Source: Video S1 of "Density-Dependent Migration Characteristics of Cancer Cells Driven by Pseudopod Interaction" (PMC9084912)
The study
The authors combine time-lapse imaging of two human triple-negative breast cancer cell lines, HCC38 and Hs578T, with Cellular Potts Model simulations, to study how local cell density relates to the way cells migrate in 2D.

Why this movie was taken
It is the basic experimental recording, a random cell migration assay on collagen-coated glass-bottom wells, with no drug or wound. Grey is DIC (cell bodies); blue is Hoechst, marking nuclei for tracking. Eight wells are shown: top row HCC38, bottom row Hs578T; columns run from low to high density, left to right, presumably 20,000, 50,000, 100,000 and 150,000 cells plated per well (panels are unlabelled, and one figure legend gives 50,000 for the bottom-right panel, so exact values are unsure). Each panel is a 2 × 2 stitch, so straight seams and uneven brightness between quadrants are imaging artefacts. Frames were taken every 11 to 13 min for about 15 h; about 71 distinct frames. No clock is printed. Scale bars 100 µm.

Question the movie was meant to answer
How do cells of each line position themselves and move relative to their neighbours, and does this differ between lines or with cell density?

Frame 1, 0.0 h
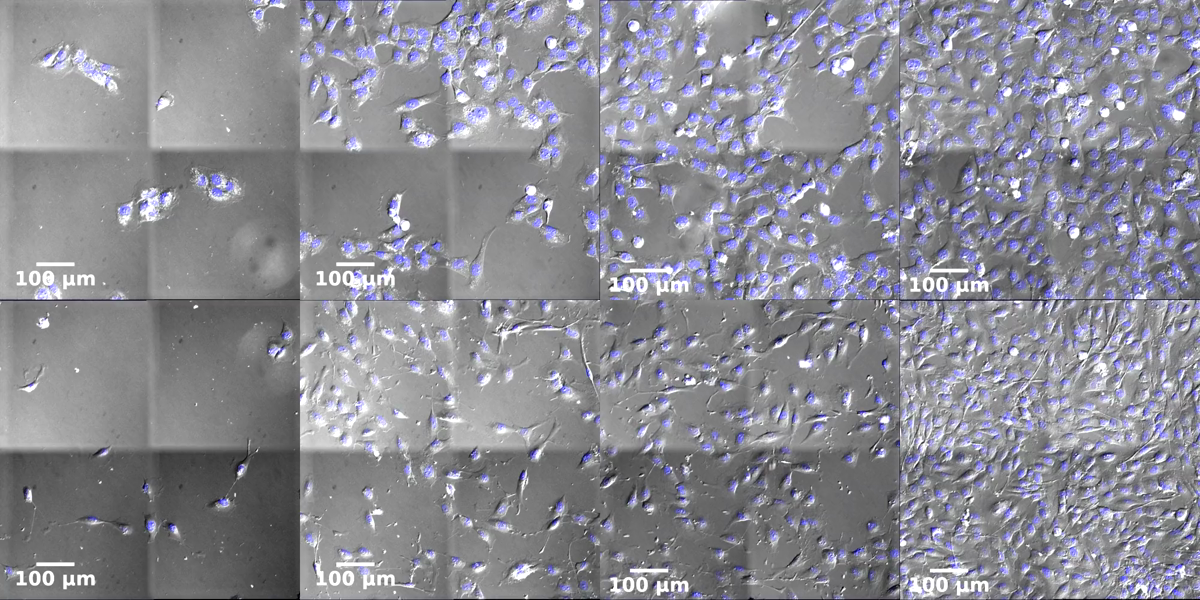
Two human triple-negative breast cancer lines are crawling on collagen, and each has already arranged itself differently. Migrating cells of this kind generally push out actin-driven lamellipodia, grip collagen through integrins and pull the rear forward with myosin. What happens when two cells touch depends on the balance between cadherin-type adhesion, which holds them together, and contact inhibition of locomotion, which turns them away. With no wound or drug to direct them, the assay asks how each line settles that balance as neighbours become more numerous.

HCC38 cells are clustered even where space is plentiful: in the sparsest well nearly all sit in a few compact islands, and at intermediate densities they form connected sheets and strands around cell-free gaps, some with smooth, concave edges that suggest tension along the border. Hs578T cells are mostly single, spindle-shaped and drawn into long processes, spread through the open space with only occasional contacts. At the highest density they pack into a near-continuous layer with locally aligned bodies, while HCC38 cells there stay more polygonal. Hoechst marks the nuclei; the bright, rounded cells are probably dividing, dying or loosely attached. One frame cannot show whether HCC38 islands arose by cohesion, by division or by clumped seeding; movement will help separate these.

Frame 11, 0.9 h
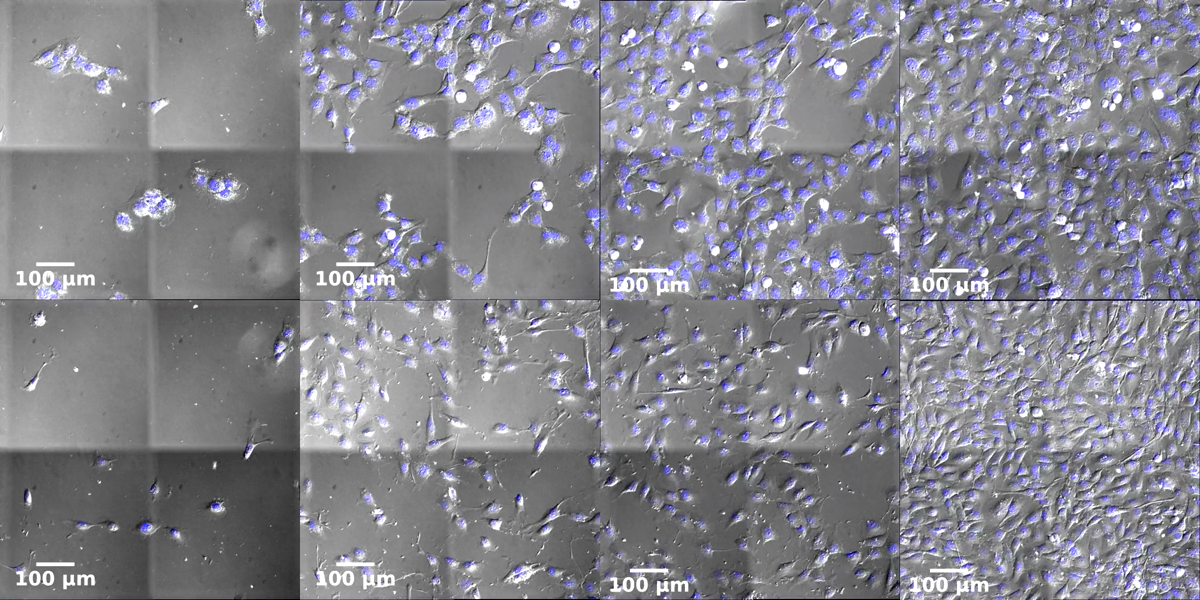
The two lines are handling their contacts differently. HCC38 cells keep theirs: in the sparsest well the islands change outline and one tightens, yet they stay almost in place and no cell walks away, as expected if adhesion makes neighbours pull against one another. At intermediate density, border cells reshape and extend processes, while the main gaps persist.

Hs578T cells redistribute individually. In the sparsest well, two cells that began close together, apparently linked by a process, move apart by tens of micrometres, and another stretches from a curved shape into a long spindle. The separation fits contact inhibition of locomotion, but one pair could also part by chance. In the crowded layer, cells mostly shuffle within the existing packing.

Some rounded cells are now better explained: in dense HCC38, one resolves into two smaller round bodies by 0.9 h, probably cytokinesis. Division can therefore add neighbours without cells having to meet, although this hour cannot show how the islands began.

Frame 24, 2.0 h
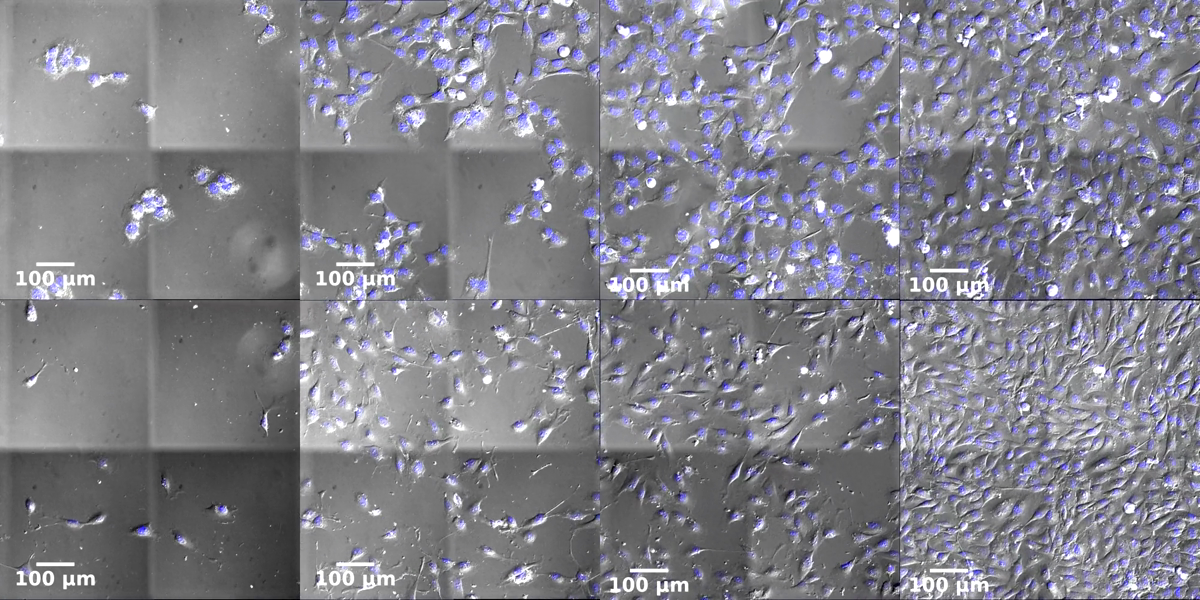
HCC38 cells are holding their islands together while the cells inside rearrange, so cohesion does not mean immobility. In the sparsest well, the elongated island has drawn most of its cells into a compact cluster, with two cells trailing beside it. In the central island, a cell that protruded from the edge has been brought into closer packing. Actomyosin tension acting through cell-cell adhesions would explain both.

The earlier statement that HCC38 cells keep their contacts needs softening: at the next density, one cell that reached a neighbouring group through a very long process has lost that link, and the process shortens toward its body. Probably protrusive contacts fail before the broad ones do.

Hs578T cells move more freely, but not always alone. In the sparsest well, one spindle covers about 80 µm of open space, heading toward a cluster of three cells, while others shift roughly 10–40 µm. Two cells remain joined by a process they have shared since 0.0 h, and cells of the cluster still touch, so contact does not automatically drive this line apart. A rounded HCC38 cell at the third density becomes a doublet by about 1.4 h, probably another division, and the large gap there remains unfilled.

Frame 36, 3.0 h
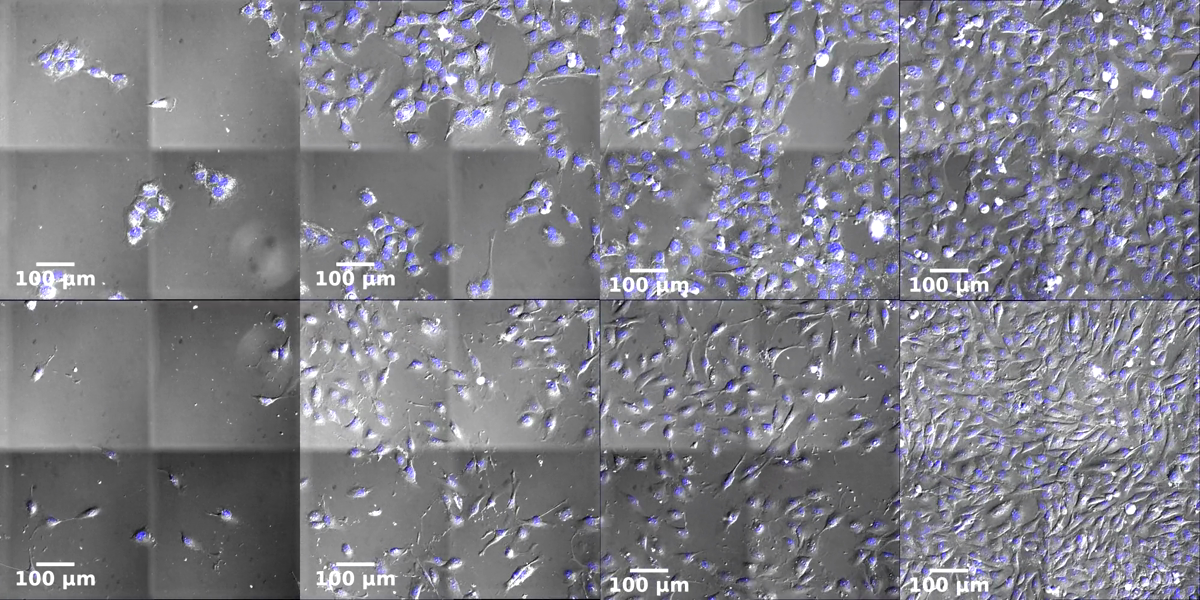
HCC38 cells are now making contacts as well as keeping them. In the sparsest well, the two trailing cells have joined the elongated island, which now ends in a continuous chain as its main cluster stretches toward them. Either side could be pulling, but the result fits adhesions that capture and hold a neighbour. A lone HCC38 cell spreads a broad front and shifts roughly 40 µm, while the islands hardly travel. So these cells can crawl, and contact probably restrains them; a stitching seam makes this cell's later shape uncertain.

The long process that lost its link at the next density has not retracted further, so I would no longer read it as steadily shortening.

Hs578T spindles continue to move individually. One covers about 50 µm toward a neighbouring pair without joining it, showing that open-space movement is not always away from neighbours. In dense HCC38, a newly rounded cell stays round from about 2.5 h, possibly entering mitosis.

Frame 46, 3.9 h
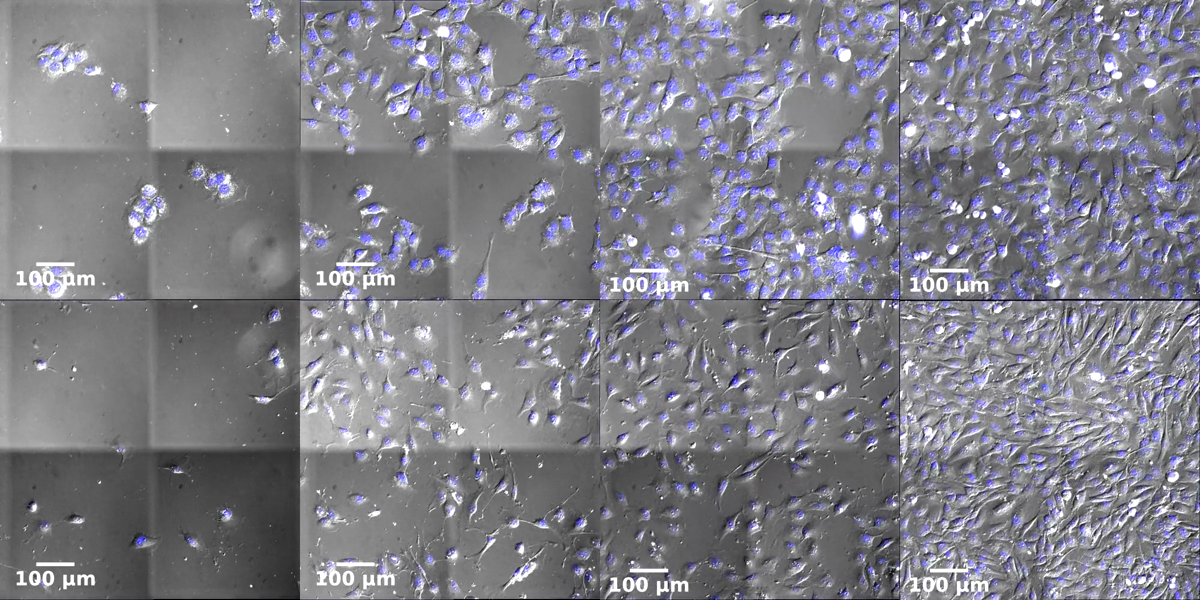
HCC38 contacts are proving reversible. In the sparsest well, the chain that joined the elongated island has come apart: the end cell now sits across a gap from the main cluster, while the nearest lone cell stretches into a spindle, then shortens and ends roughly 30 µm closer to it. The last note's reading of adhesions that "capture and hold" a neighbour was too strong. Single-cell links probably rest on small contact areas that fail under traction, whereas cells inside islands share several borders and stay together.

At the third density, an HCC38 cell draws out a thin, straight process roughly 150 µm or longer among its neighbours, mostly after 3.3 h. It could be active extension or a rear left stuck as the body moved. The large gap stays open but has lost about a fifth of its clear area since 0.0 h, so its border is creeping inward.

In the sparsest Hs578T well, one spindle shortens and its body moves about 30 µm toward a neighbour, again not simply avoiding it. The densest Hs578T layer keeps its alignment, yet its nuclei now cover about 18 µm in an hour, up from about 14 µm at the start. Crowding therefore guides these cells more than it cages them.

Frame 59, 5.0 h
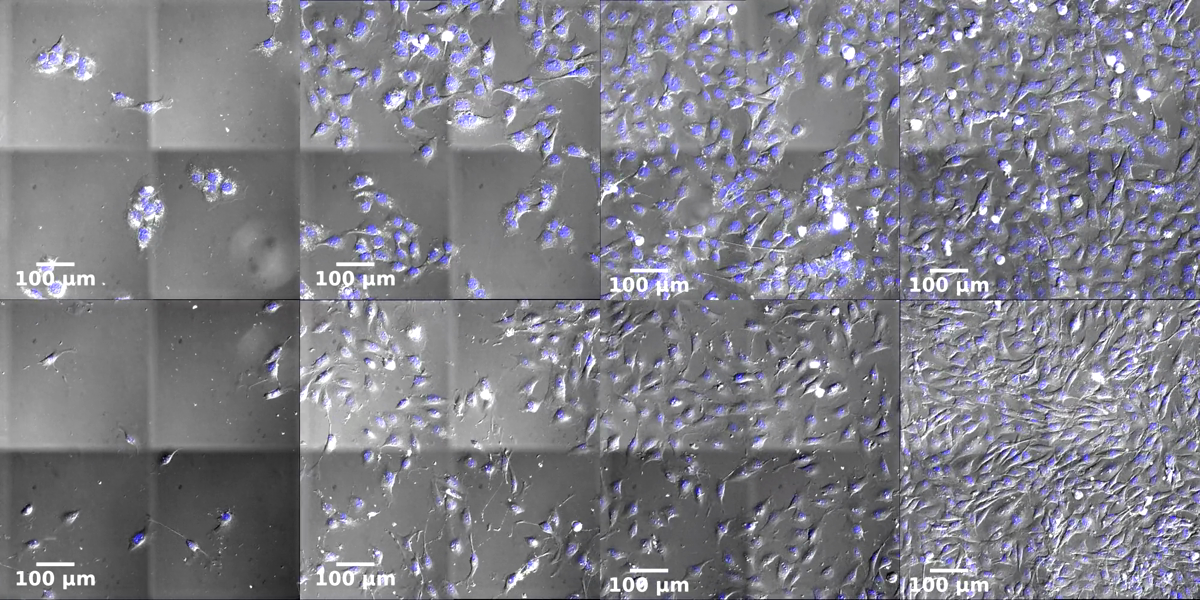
HCC38 cells are exchanging partners more readily than simple cohesion would predict. In the sparsest well, the cell that broke from the elongated island does not rejoin it; between about 4.2 and 4.6 h it meets the lone cell, and they form a stretched pair separate from the island. Small contacts therefore both form and fail, while the broad-bordered islands stay put.

At the next density, the HCC38 cell with the long process draws it in step by step: its tip lies about 130 µm from the nucleus at 3.9 h, then about 110, 75 and 40 µm at 4.1, 4.3 and 4.5 h. Retraction near 2 µm per minute over several frames fits actomyosin contraction as successive adhesions let go; a single snap is not needed.

At the third density, one cell has left the gap's border and sits inside it, and the clear area is now about a third smaller than at 0.0 h. The gap is closing slowly, by single cells and by border cells spreading in.

In the sparsest Hs578T well, the two cells linked since 0.0 h lose their bridge between 4.1 and 4.3 h, so contacts in this line can last for hours. Another cell draws out a very fine process roughly 100 µm long. The densest layer keeps its alignment.

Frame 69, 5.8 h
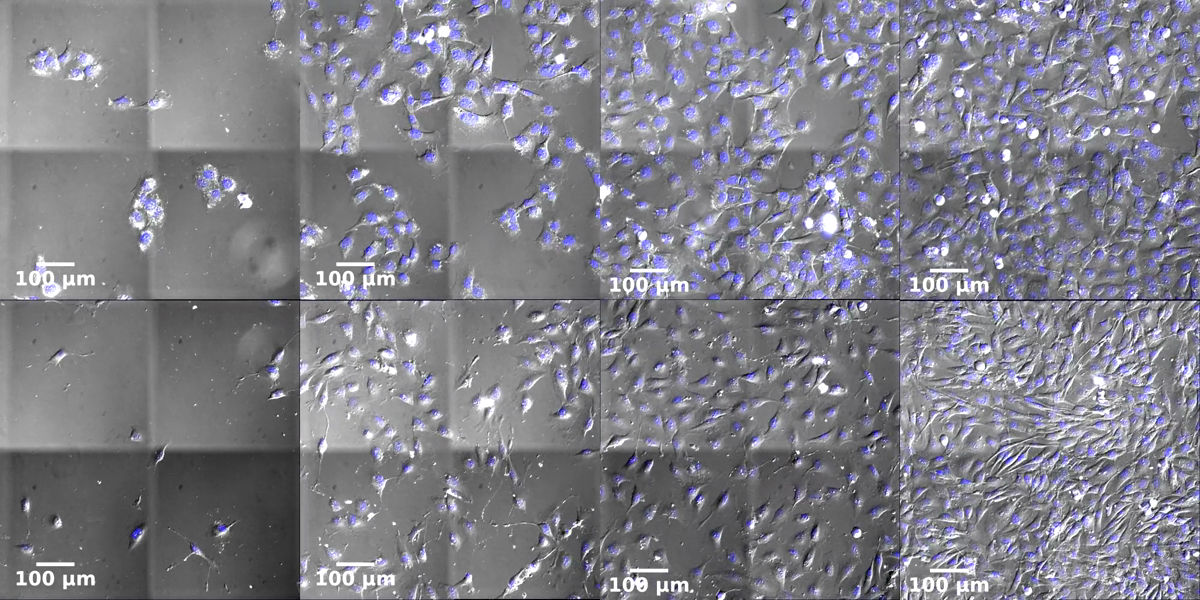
HCC38 cells at the third density are gradually closing the large gap. The cell inside it advances only about 15 µm, with a stretched tail toward the border, but the clear area falls from about 14,000 to 11,000 µm² within the hour, so border cells are spreading inward too, probably by lamellipodia. Nearby, a tight knot of cells opens into a ring without scattering, so packed neighbours can shift while staying together. The long process first seen there at 3.9 h fades after 5.4 h and is hard to find by 5.8 h, so it was temporary.

In the sparsest well, the stretched HCC38 pair persists. A bright, irregular body appears beside the right-hand island between 5.1 and 5.4 h and becomes compact by 5.6 h, while all four of the island's nuclei remain. It therefore came from outside, most likely a loosely attached cell that landed there, although debris is possible.

The Hs578T cell with the fine process loses the tip but keeps about 90 µm of it, with branches on its other side, suggesting it is repolarizing. A separate fragment about 45 µm long, without Hoechst signal, becomes distinct near where the tip ended. It may be cytoplasm pinched off without a nucleus, though its origin is not clear.

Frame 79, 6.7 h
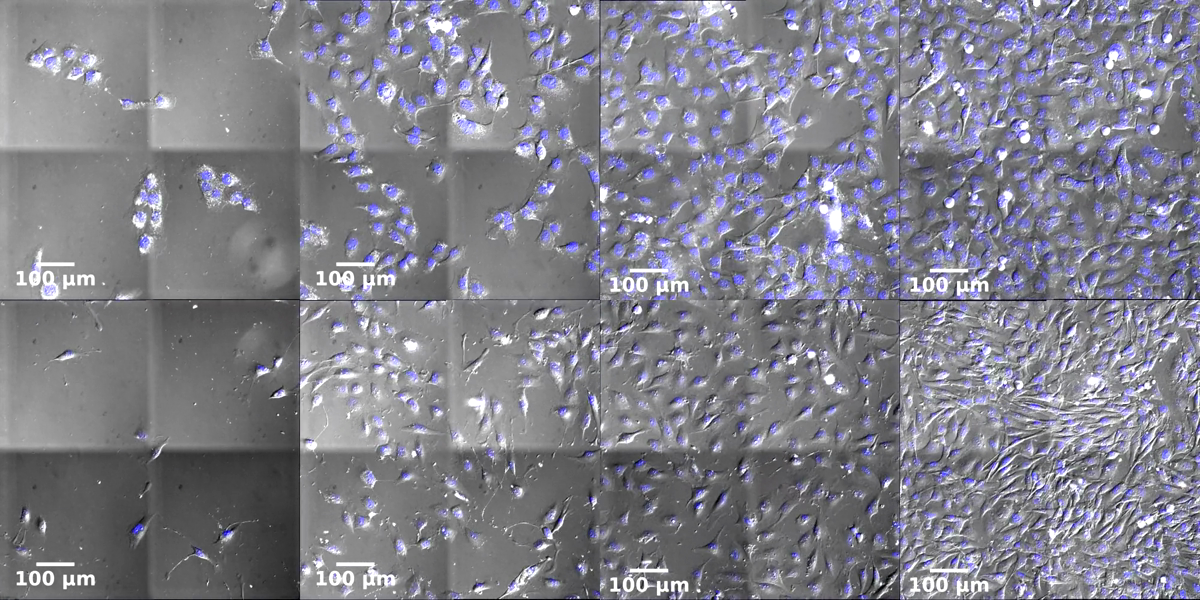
HCC38 islands can gain members from outside. The body beside the sparsest well's right-hand island spreads by 6.3–6.4 h into two flattened cells with Hoechst-labelled nuclei, raising the island from four cells to six. It was therefore alive and may have divided around landing, although two attached cells arriving together would look similar. In dense HCC38, one round cell becomes a clear doublet by 6.3 h, probably cytokinesis, and some other round cells disappear, so at least part of that population is mitotic. A cell-free gap near that field's edge widens meanwhile.

The stretched HCC38 pair sends a thin process toward the island its partner left, nearly or actually bridging the gap from 6.3 h, so separation is not final. At the third density, the gap's clear area drops below half its starting size by 6.4 h as border cells move in.

In the sparsest Hs578T well, two cells near the edge approach to about 50 µm without joining, another case against simple avoidance. The Hoechst-free fragment elongates and travels about 35 µm; enucleated cells can likewise migrate on flat surfaces (PMC7500557). The densest layer keeps its alignment.

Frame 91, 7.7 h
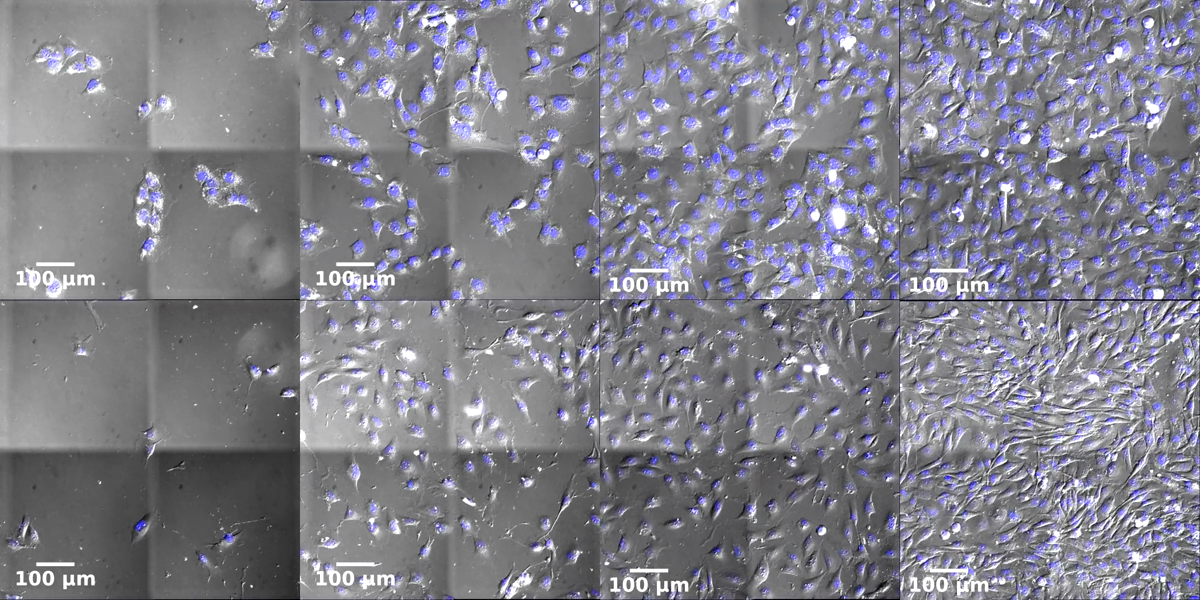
HCC38 cells appear to transmit traction through even a thin link. In the sparsest well, the stretched pair keeps its fine bridge to the elongated island until about 7.4 h. Over the same period, the island's end cell shifts toward the pair while the rest stays clustered. By 7.7 h the bridge is hard to see and the pair has shortened into two compact bodies. Contractile pulling across the link, then its release, would explain this order, though the end cell could also have crawled out itself.

In dense HCC38, rounding no longer points mainly to mitosis. Several round cells, including one beside the cell-free gap, become irregular, bead-like clusters from about 7.2 h instead of clean doublets, probably apoptotic blebbing. Between 7.5 and 7.7 h a second gap opens in the middle of this layer as a bordering cell draws back. At the third density the opposite happens: the old gap shrinks to about a quarter of its starting area.

In the sparsest Hs578T well, spindles that were approaching come together and probably touch, so the earlier failure to join was not lasting avoidance. The Hoechst-free fragment glides roughly 100 µm in the hour, several times farther than the nucleated cells. The densest layer keeps its alignment.

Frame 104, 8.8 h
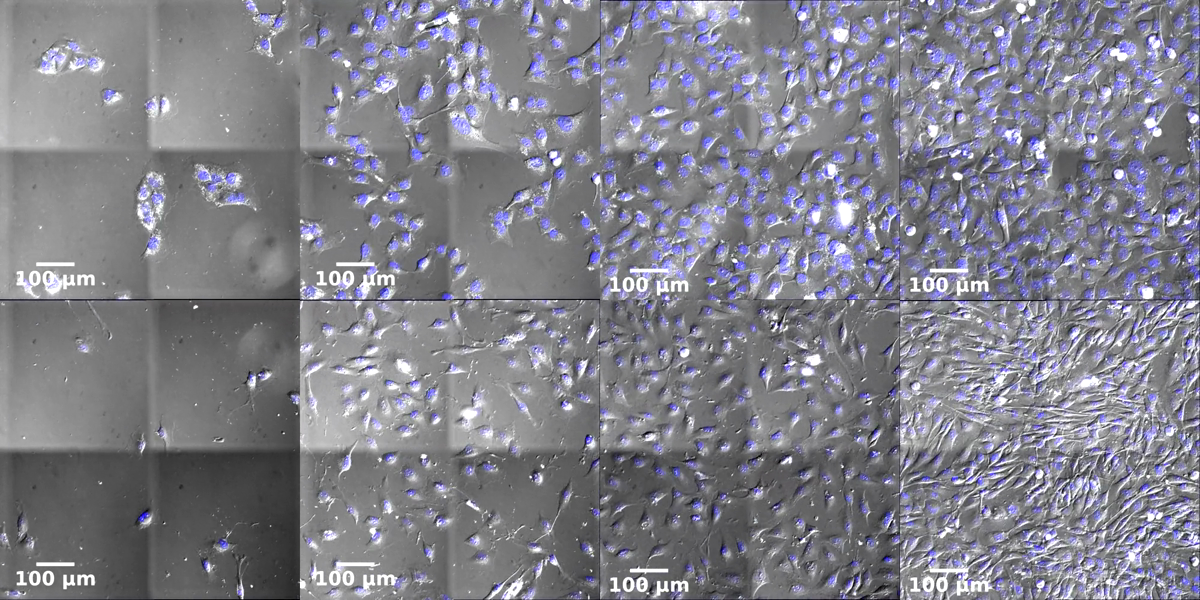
HCC38 cells can leave an island under their own power. In the sparsest well, the elongated island's end cell keeps moving toward the compact pair after the fine bridge is no longer visible, travels roughly 50 µm and is clearly separate by 8.7 h. That weakens my traction reading: its own crawling now explains the later movement better, although an unseen thread could remain. The rest of the island stays compact, and the pair tightens.

At the next density, a cell stretches between an isolated cluster and the group beyond it, so links still form as others fail. At the third density the large gap is nearly closed: several nuclei now lie inside its original outline.

In dense HCC38, two neighbouring round cells become irregular and bead-like in succession, one by 8.5 h and the other by 8.7 h, again suggesting apoptosis rather than division. A round body on a spindle cell apparently shifts more than 100 µm between 8.4 and 8.6 h, too fast for crawling, so it was probably loosely attached; the spindle remains.

In the sparsest Hs578T well, a pair that touched by 7.7 h has parted to about 65 µm. The densest Hs578T layer keeps its alignment.

